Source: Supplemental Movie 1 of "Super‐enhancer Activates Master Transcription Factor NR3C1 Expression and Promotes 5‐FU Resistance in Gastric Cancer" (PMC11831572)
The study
The authors map super-enhancers (dense clusters of enhancers) in human gastric cancer cells that differ in sensitivity to the chemotherapy drug 5-fluorouracil, and study NR3C1 (the glucocorticoid receptor), including how its protein is distributed and behaves in the nucleus.

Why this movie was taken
It belongs to the live imaging of NR3C1 inside cells. Cells express NR3C1 fused to the red fluorescent protein mCherry, so red shows where the tagged NR3C1 is; black is little or no signal. The matching figure uses HS-746T gastric cancer cells; the movie's own caption does not name the line. The frames show one square, highly magnified, pixelated field in a single red channel with black side borders, apparently a small part of a nucleus. There are 15 frames. No clock or scale bar is visible, and the frame interval and scale are not stated for this movie. No drug or knockdown is mentioned for it.

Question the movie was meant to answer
How do the areas of NR3C1-mCherry signal in the nucleus behave over time, in shape, position and relation to one another?

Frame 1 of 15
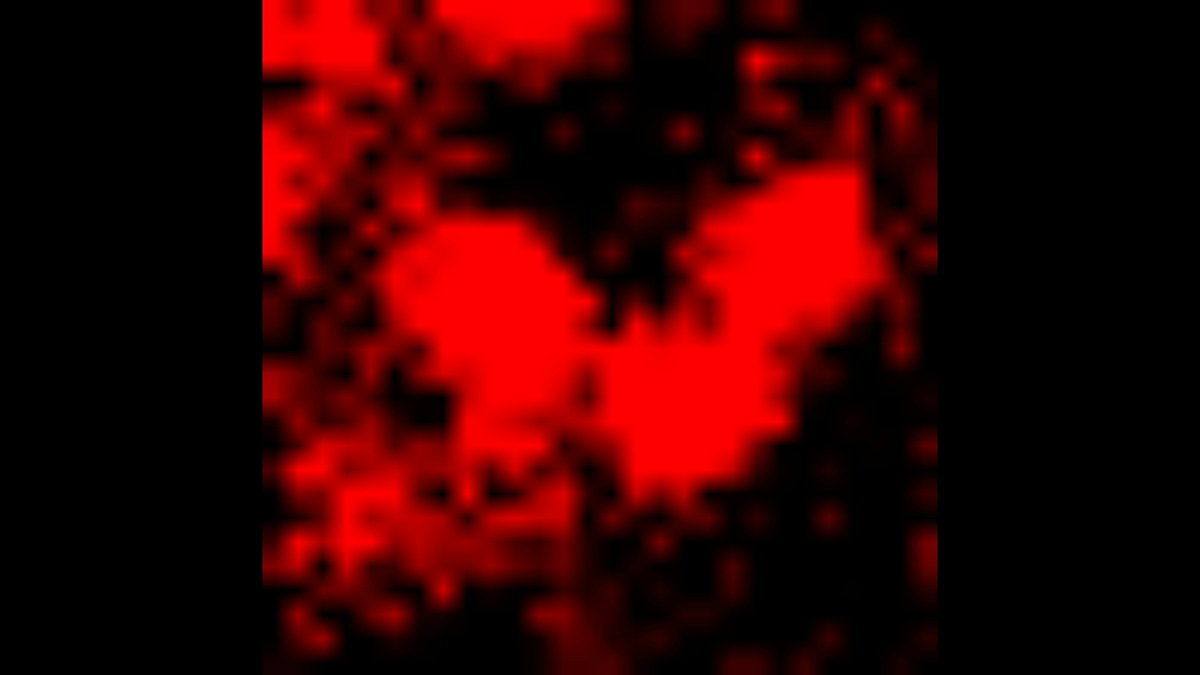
NR3C1, the glucocorticoid receptor, is a ligand-activated transcription factor, and the mCherry tag shows where it gathers within what is probably a small part of a gastric cancer cell nucleus. From other work, hormone releases the receptor from cytoplasmic chaperones, and it enters the nucleus and binds DNA response elements, mostly for seconds at a time. There it recruits coactivators such as Mediator, partly through its disordered N-terminal region. Receptor can also collect in nuclear foci that exchange molecules with the surrounding nucleoplasm. The movie asks whether such foci behave like liquid droplets, which meet, fuse and round up, or like receptor held on a chromatin scaffold.

At the start, NR3C1 is unevenly distributed. Three dense areas form a V: the middle one is broadly continuous with one arm, and only a thin bridge of signal links it to the other, with a dim gap beside it. More receptor lies in patches at the field's edge, and weaker, speckled signal surrounds them. The joined pair is elongated rather than round, which could mean an unfinished merger, a body about to split, or neighbours too close to resolve. Because the signal is clipped inside the dense areas, their receptor concentrations cannot be compared. One frame cannot tell contact from fusion.

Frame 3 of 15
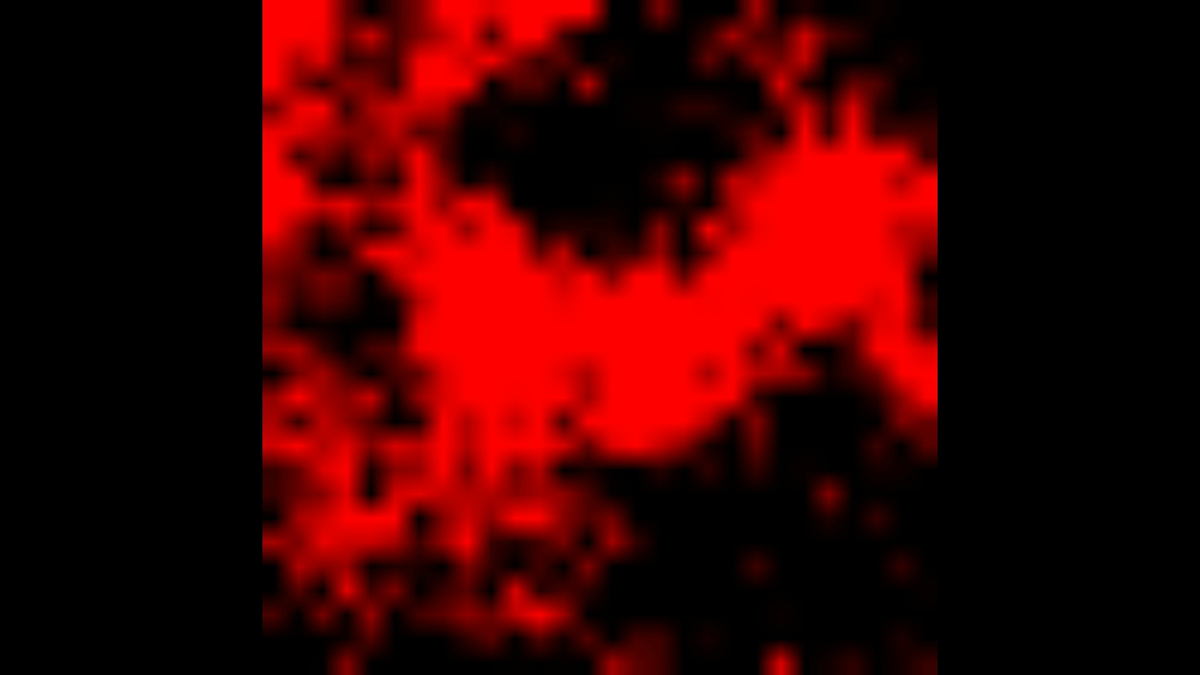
The NR3C1 areas are becoming more closely connected, which fits the early stage of droplets merging but does not prove it. The thin bridge between the middle area and its once-separate neighbour widens first, then becomes a broad neck. The dim gap beside it shrinks to a small notch, so dense signal now runs through all three areas. The middle area has also shifted toward the mouth of the V, flattening it, while the far arm has broadened and reached outward to the field's edge. Because the areas move in different directions, drift of the whole field cannot explain this.

If these are liquid condensates, receptor probably flows into the neck, and surface tension should next pull the band into a rounder body. It is still elongated and uneven, so receptor on chromatin domains pushed together, or a slight focus change, remains possible. With the signal clipped, a modest rise in receptor between the areas could also look like full joining.

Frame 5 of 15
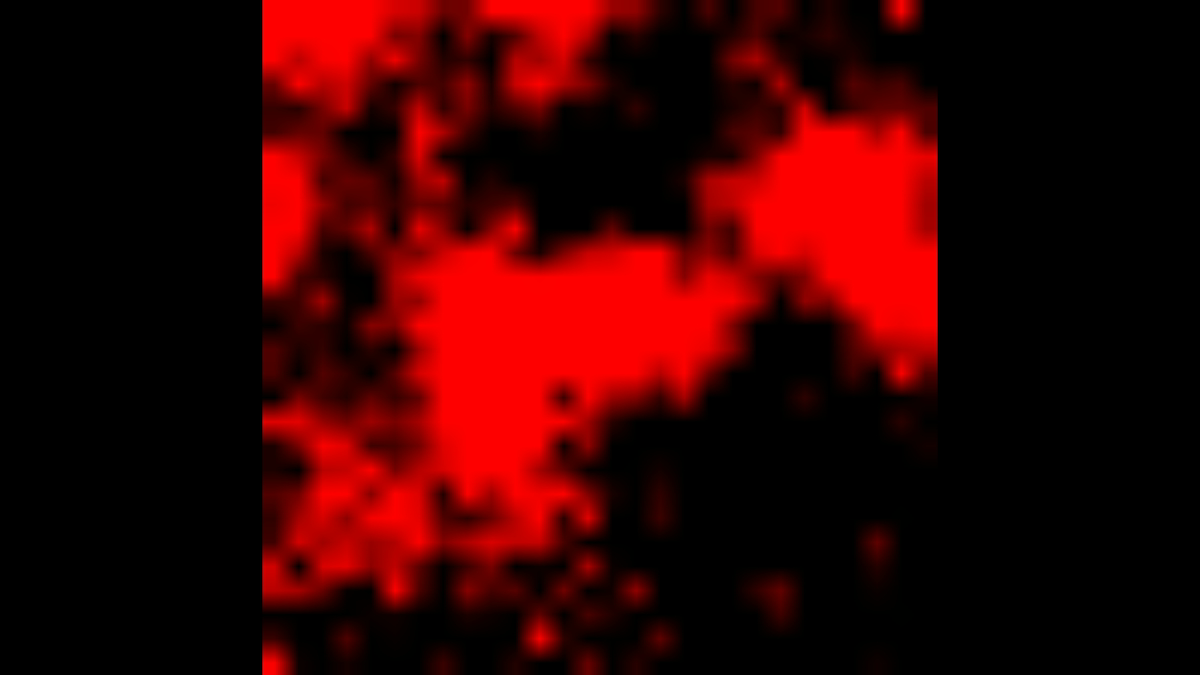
The middle NR3C1 area is changing partners: it has joined more fully with its once-separate neighbour while its link to the far arm thins. That link narrows and dims in two steps, to a little under half its earlier signal, leaving a weak strand between two facing tips. Meanwhile the middle area's lower bulge pulls in and its boundary with the neighbour disappears, leaving one dense, wedge-shaped body. The speckled receptor around the bodies stays about as bright, so bleaching or a general loss of receptor does not explain the thinning. The clipped bodies would look bright even if they had lost some receptor.

A free liquid band would be expected to round up as a whole, but here one junction consolidates and the other weakens. Surface tension alone could split a stretched liquid bridge, but a broad neck would usually round up. Something may therefore be pulling or holding the far arm, perhaps moving chromatin to which receptor is bound. Receptor leaving the neck faster than it binds, or the neck tilting out of focus, would look similar. The wedge's angular outline also fits a tethered or slowly relaxing body better than a free droplet.

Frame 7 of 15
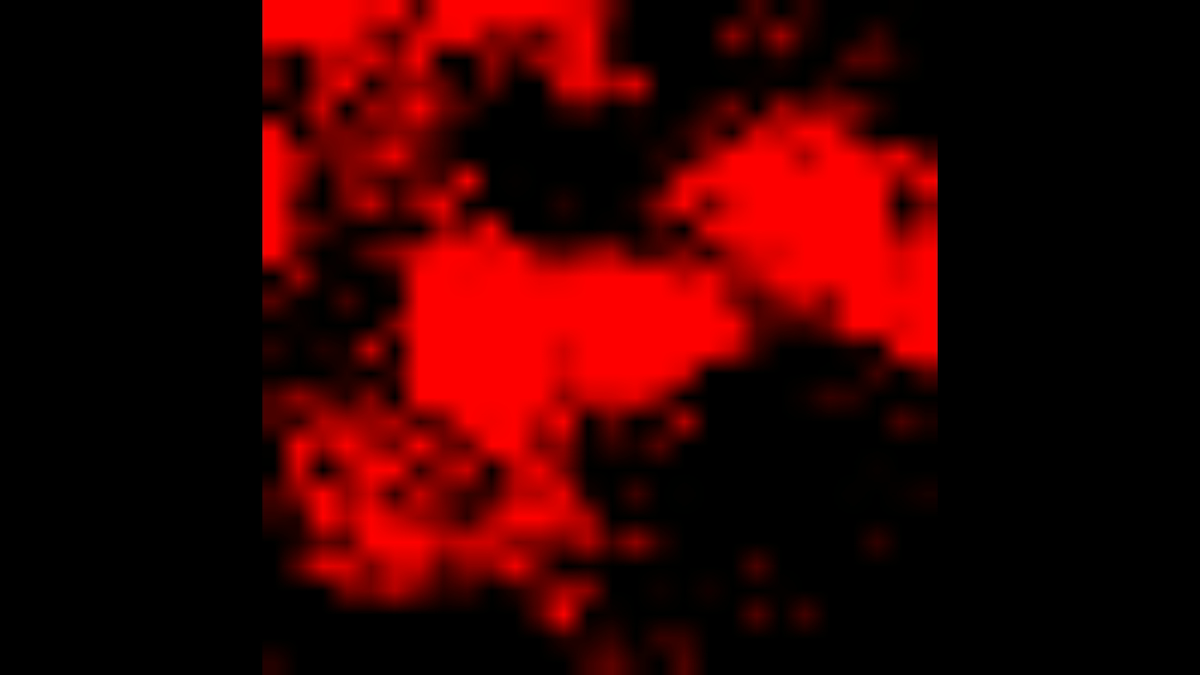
The dense contact between the NR3C1 wedge and the far arm lapses, but receptor does not clear from the junction, so this is a weakened link rather than a clean split. A narrow dark gap first opens on the underside of the neck, while patchy, intermediate signal still spans its inner side. Then the far arm's near flank edges toward the wedge, its outer side opens a dim pocket, and weak signal returns to the underside gap. The wedge's facing tip stays put and the field as a whole does not shift, so the spacing itself narrows. The signal left across the neck is similar to the speckled receptor elsewhere, so it could be ordinary nucleoplasmic receptor rather than a true strand.

This weakens the earlier idea of a steady pull on the far arm; back-and-forth jostling of chromatin-bound receptor, or receptor exchanging in a shared zone, fits better. The wedge remains one body, but its lower lobe shortens and its other end becomes blunter, leaving a shallow notch between them. That could be partial rounding of a slow fluid, yet the notch suggests that the two merged parts keep some separate identity.

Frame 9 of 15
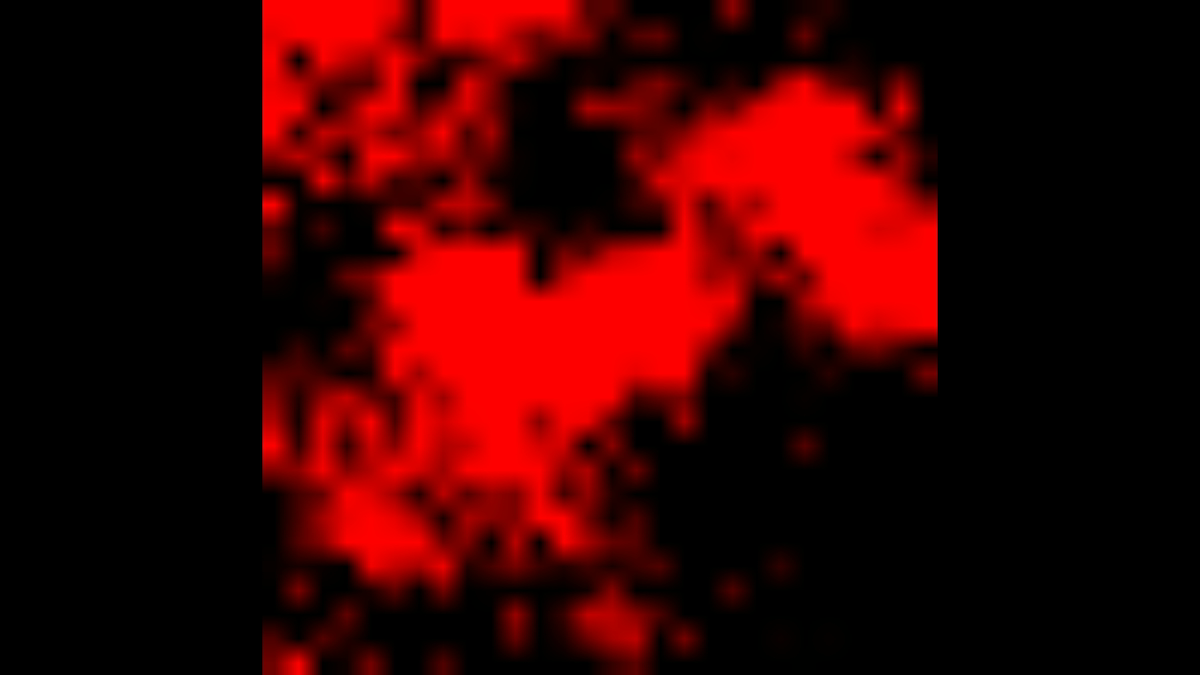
Dense receptor again joins the wedge and the far NR3C1 arm, but the renewed join spreads and turns patchy rather than becoming a thick neck. The weak signal of the last note first fills in as the wedge's near end reaches up to the arm, making a short, dense join. That join then narrows to a thin strand along its inner side, while weaker, patchy signal spreads beside it. The total signal across the junction does not fall, so receptor is more spread out there rather than clearly leaving. The surrounding speckle did not brighten when the join formed, so a general rise in signal does not explain it.

Freely flowing droplets would usually widen such a neck smoothly. Reversible contact between bodies restrained by chromatin, or receptor binding and leaving a shared zone, fits at least as well. Clipping and slight focus changes could exaggerate both joining and thinning.

The wedge stays whole but keeps remodelling: its lower lobe lengthens and its underside notch largely fills, while a new notch opens on the opposite side. I previously read the underside notch as a sign of separate identity; its filling weakens that, and suggests the material is deformable or exchanging. The persistent irregular outline still argues against simple surface-tension rounding.

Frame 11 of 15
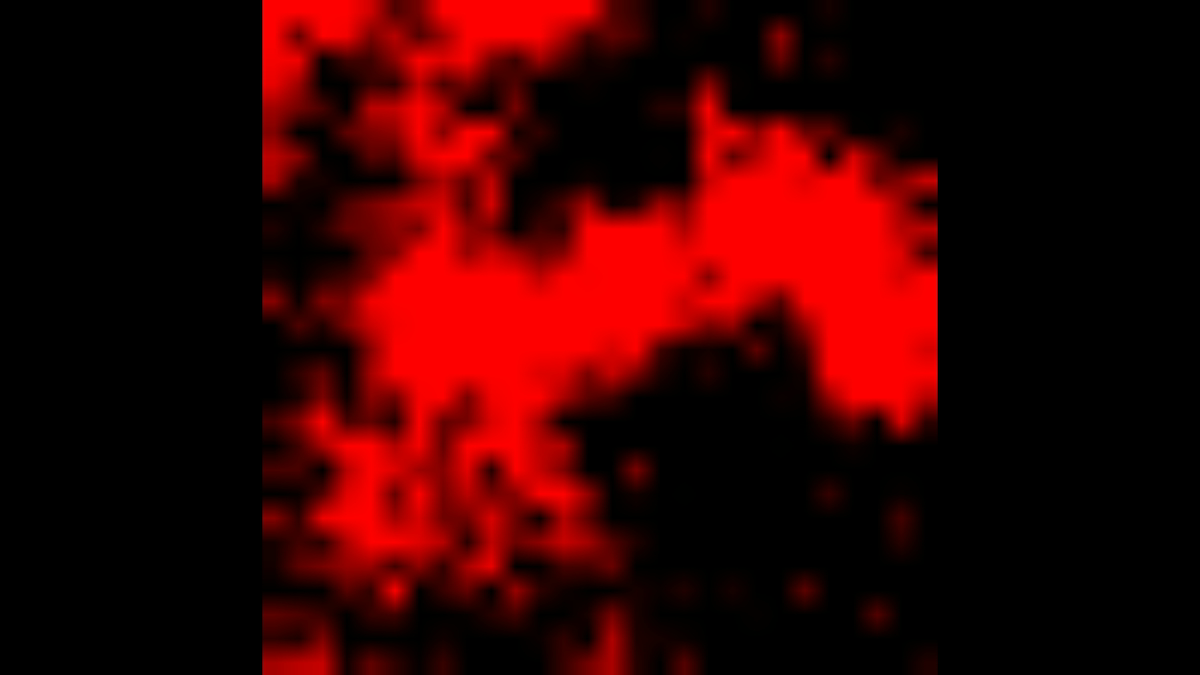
The link between the wedge and the far NR3C1 arm thickens clearly, its signal growing by more than half over this interval. Moderate signal first fills in beside the thin strand. The far arm then shifts down toward the wedge, and the join becomes a broad, dense neck with only a small dim spot inside. The patches at the upper edge barely move, so this is not drift of the whole field.

A widening neck is what coalescing fluid would produce, but this link's dense contact has already lapsed once, and the joined body is still a bent band. Reversible contact as the underlying chromatin moves, with receptor binding across the contact zone, therefore remains at least as likely.

Meanwhile, the wedge's lower lobe shortens and frays into patchy signal that runs into a neighbouring patch. Receptor may be redistributing toward the band or dispersing locally, though clipped signal and focus changes prevent tracing where it goes.

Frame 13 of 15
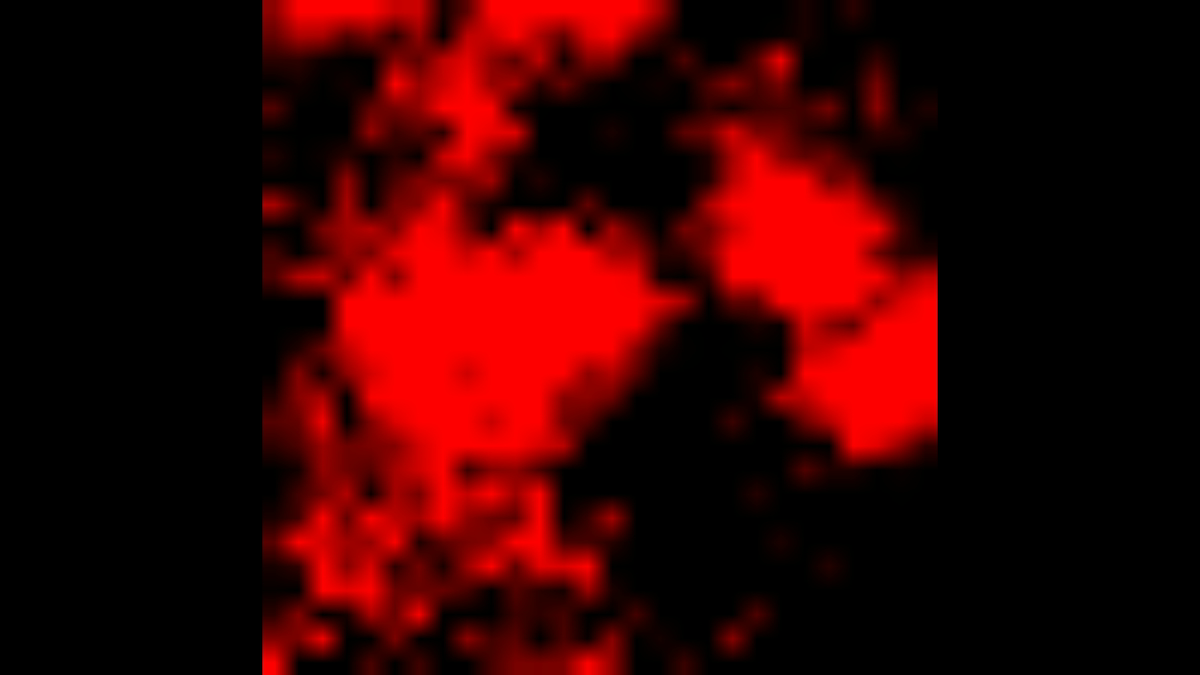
The wedge and the far NR3C1 arm separate cleanly for the first time, so the thick neck of the last note was not a step toward lasting fusion. The neck first becomes patchier and loses density along its underside, then empties almost completely in one frame step. A pointed tip on the wedge now faces the arm across a dark gap, unlike the earlier lapse, when diffuse receptor still spanned the junction. The whole wedge shifts away from the arm, its rear side advancing as its near end draws back, while the arm's upper part moves slightly the other way. The far arm also starts to divide: its waist narrows, then a dim seam partly crosses it, with the two lobes still well joined on the inner side.

Parting of bodies that had joined broadly fits attachment to chromatin regions that move relative to one another, with receptor binding and leaving between them. The wedge also thickens below and becomes somewhat more compact, and the arm's upper lobe looks rounder. Partial relaxation of a soft, fluid-like material after release would look like that, so tethering and fluidity may both apply, although the wedge's displacement accounts for part of its tip's retreat. Tilting out of focus could still exaggerate the gap and seam.

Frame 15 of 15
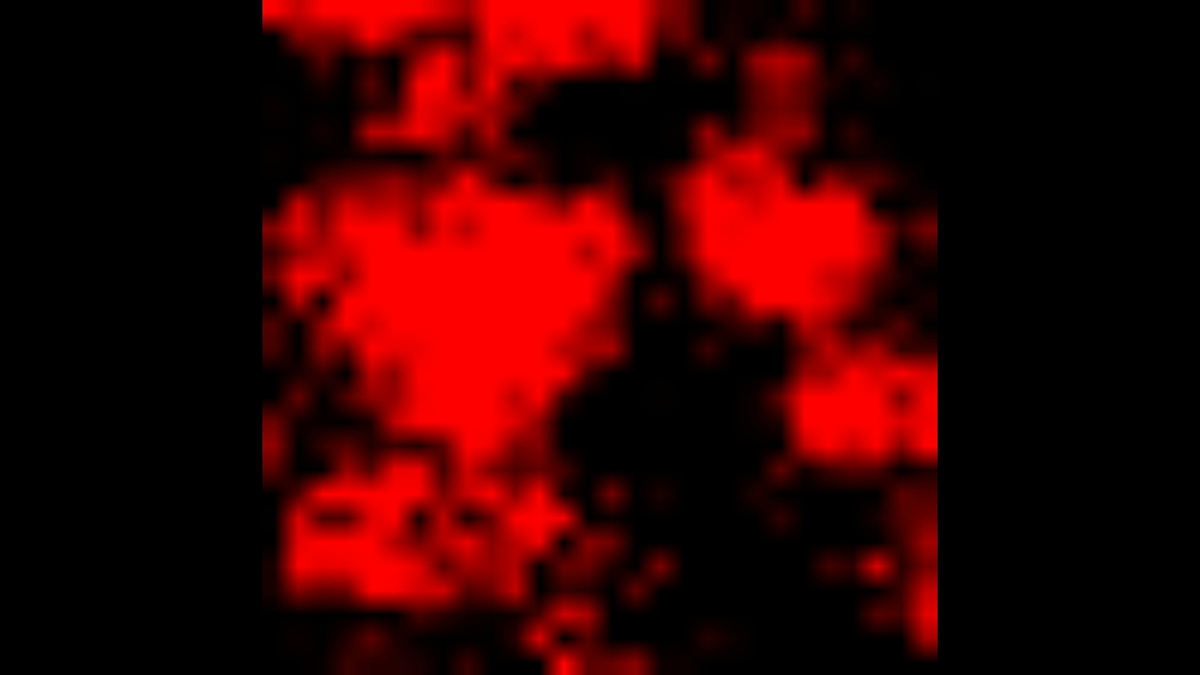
The far NR3C1 arm carries its division further: receptor thins across its waist into a patchy link, then a weak strand, with less than half the signal it had two frames earlier, joins a compact upper lobe to a smaller lower one. The lower lobe is cut off by the field's edge, so it may be part of a larger area lying outside. The wedge loses its pointed tip and moves further away, staying apart from the upper lobe even as that lobe shifts back toward it. The gap between them stays receptor-poor through both frames.

The wedge settles into a blunt triangle, still not a sphere. Below it, the speckled receptor that has been there all along thickens into a denser, perforated patch touching its lower tip; this patch has brightened and faded before, so it may be another fluctuation. Local binding, clustering or a focus change could each cause it.

Overall, one merger lasts, another junction weakens, thickens and is then lost, and one body partly divides. Deformable, exchanging assemblies restrained by chromatin probably explain this better than free droplets. However, clipped signal and one focal plane leave liquid behaviour unproven, and the upper lobe's unsteady outline weakens my earlier rounding argument.

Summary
NR3C1 is a hormone-activated transcription factor. In other work it binds chromatin briefly, mostly for seconds (PMC5482060), recruits coactivators, and gathers in nuclear foci that exchange molecules with the nucleoplasm (PMC5524710). Here, NR3C1-mCherry forms dense, irregular areas that remodel throughout; only frame numbers give the timing.

In frame 1 three areas form a V, with the middle one broadly joined to one arm and thinly bridged to its other neighbour. By frame 3 all three are connected. By frame 5 the middle area and that neighbour form one wedge, which stays whole to the end, while its link to the far arm thins. Dense contact there lapses (frames 5–7), though diffuse receptor still spans it, then returns (8) and thickens to a maximum at frame 11. It is lost almost completely at frame 13, as the wedge moves away, and stays lost. The far arm meanwhile partly divides into two lobes (12–15). Soft, exchanging assemblies restrained by chromatin probably explain this best.

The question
The movie answers partly. It shows clearly that the NR3C1 areas are dynamic: they shift relative to one another, change outline, join and separate. One junction becomes a lasting merger (frames 1–5, still whole in 15). Another weakens, recovers and finally parts cleanly (5–13), and the far arm partly divides (12–15). The merger and widening necks are compatible with liquid-like fusion, and in other cells fused GR foci also stayed together (PMC7268505). But the wedge never becomes round, and one broad neck fails. In the paper's companion movie a smaller area joins a larger one, yet the product soon returns to about the larger area's earlier size, so joining does not simply add up there either. Neither movie establishes liquid condensates. Clipped signal, coarse pixels, a single plane and the unknown interval and scale leave focus changes, chromatin motion and receptor binding turnover as alternatives.

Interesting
1. At one junction dense contact lapses and returns (frames 5–8), and a thick neck later fails (11–13). Flexible chromatin may hold neighbouring receptor-rich sites within reach; in other cells GR foci move about as far as DNA-bound histones and re-form at similar places (PMC7268505). Confidence is high for the final separation, moderate for the earlier lapse, low for tethering. Fast 3D imaging with labelled DNA loci would test it. A DNA-binding-deficient receptor would be hard to interpret, because one with impaired DNA binding formed few foci (PMC7268505).

2. The merged wedge keeps changing but remains angular. It may be a viscoelastic assembly, or several binding sites closer than the microscope resolves. Confidence is high for the shape, low for the material. Unclipped super-resolution imaging, half-area photobleaching and shape-relaxation measurements, at matched low expression, would help separate these.

3. The region below the far arm stays receptor-poor almost throughout (frames 1–15), with weak signal at its outer edge only at the end. Speckled receptor persists below the wedge, while a receptor-rich patch on the wedge's outer side fades from about frame 7 as the wedge moves toward it. The poor region could be compact chromatin, a nucleolus or another compartment that excludes receptor; the fading patch could be leaving the field or losing receptor. Confidence is moderate for the pattern, low for identity. Co-imaging DNA, a nucleolar marker, H3K27ac and a freely diffusing fluorescent protein would distinguish exclusion from lack of binding.

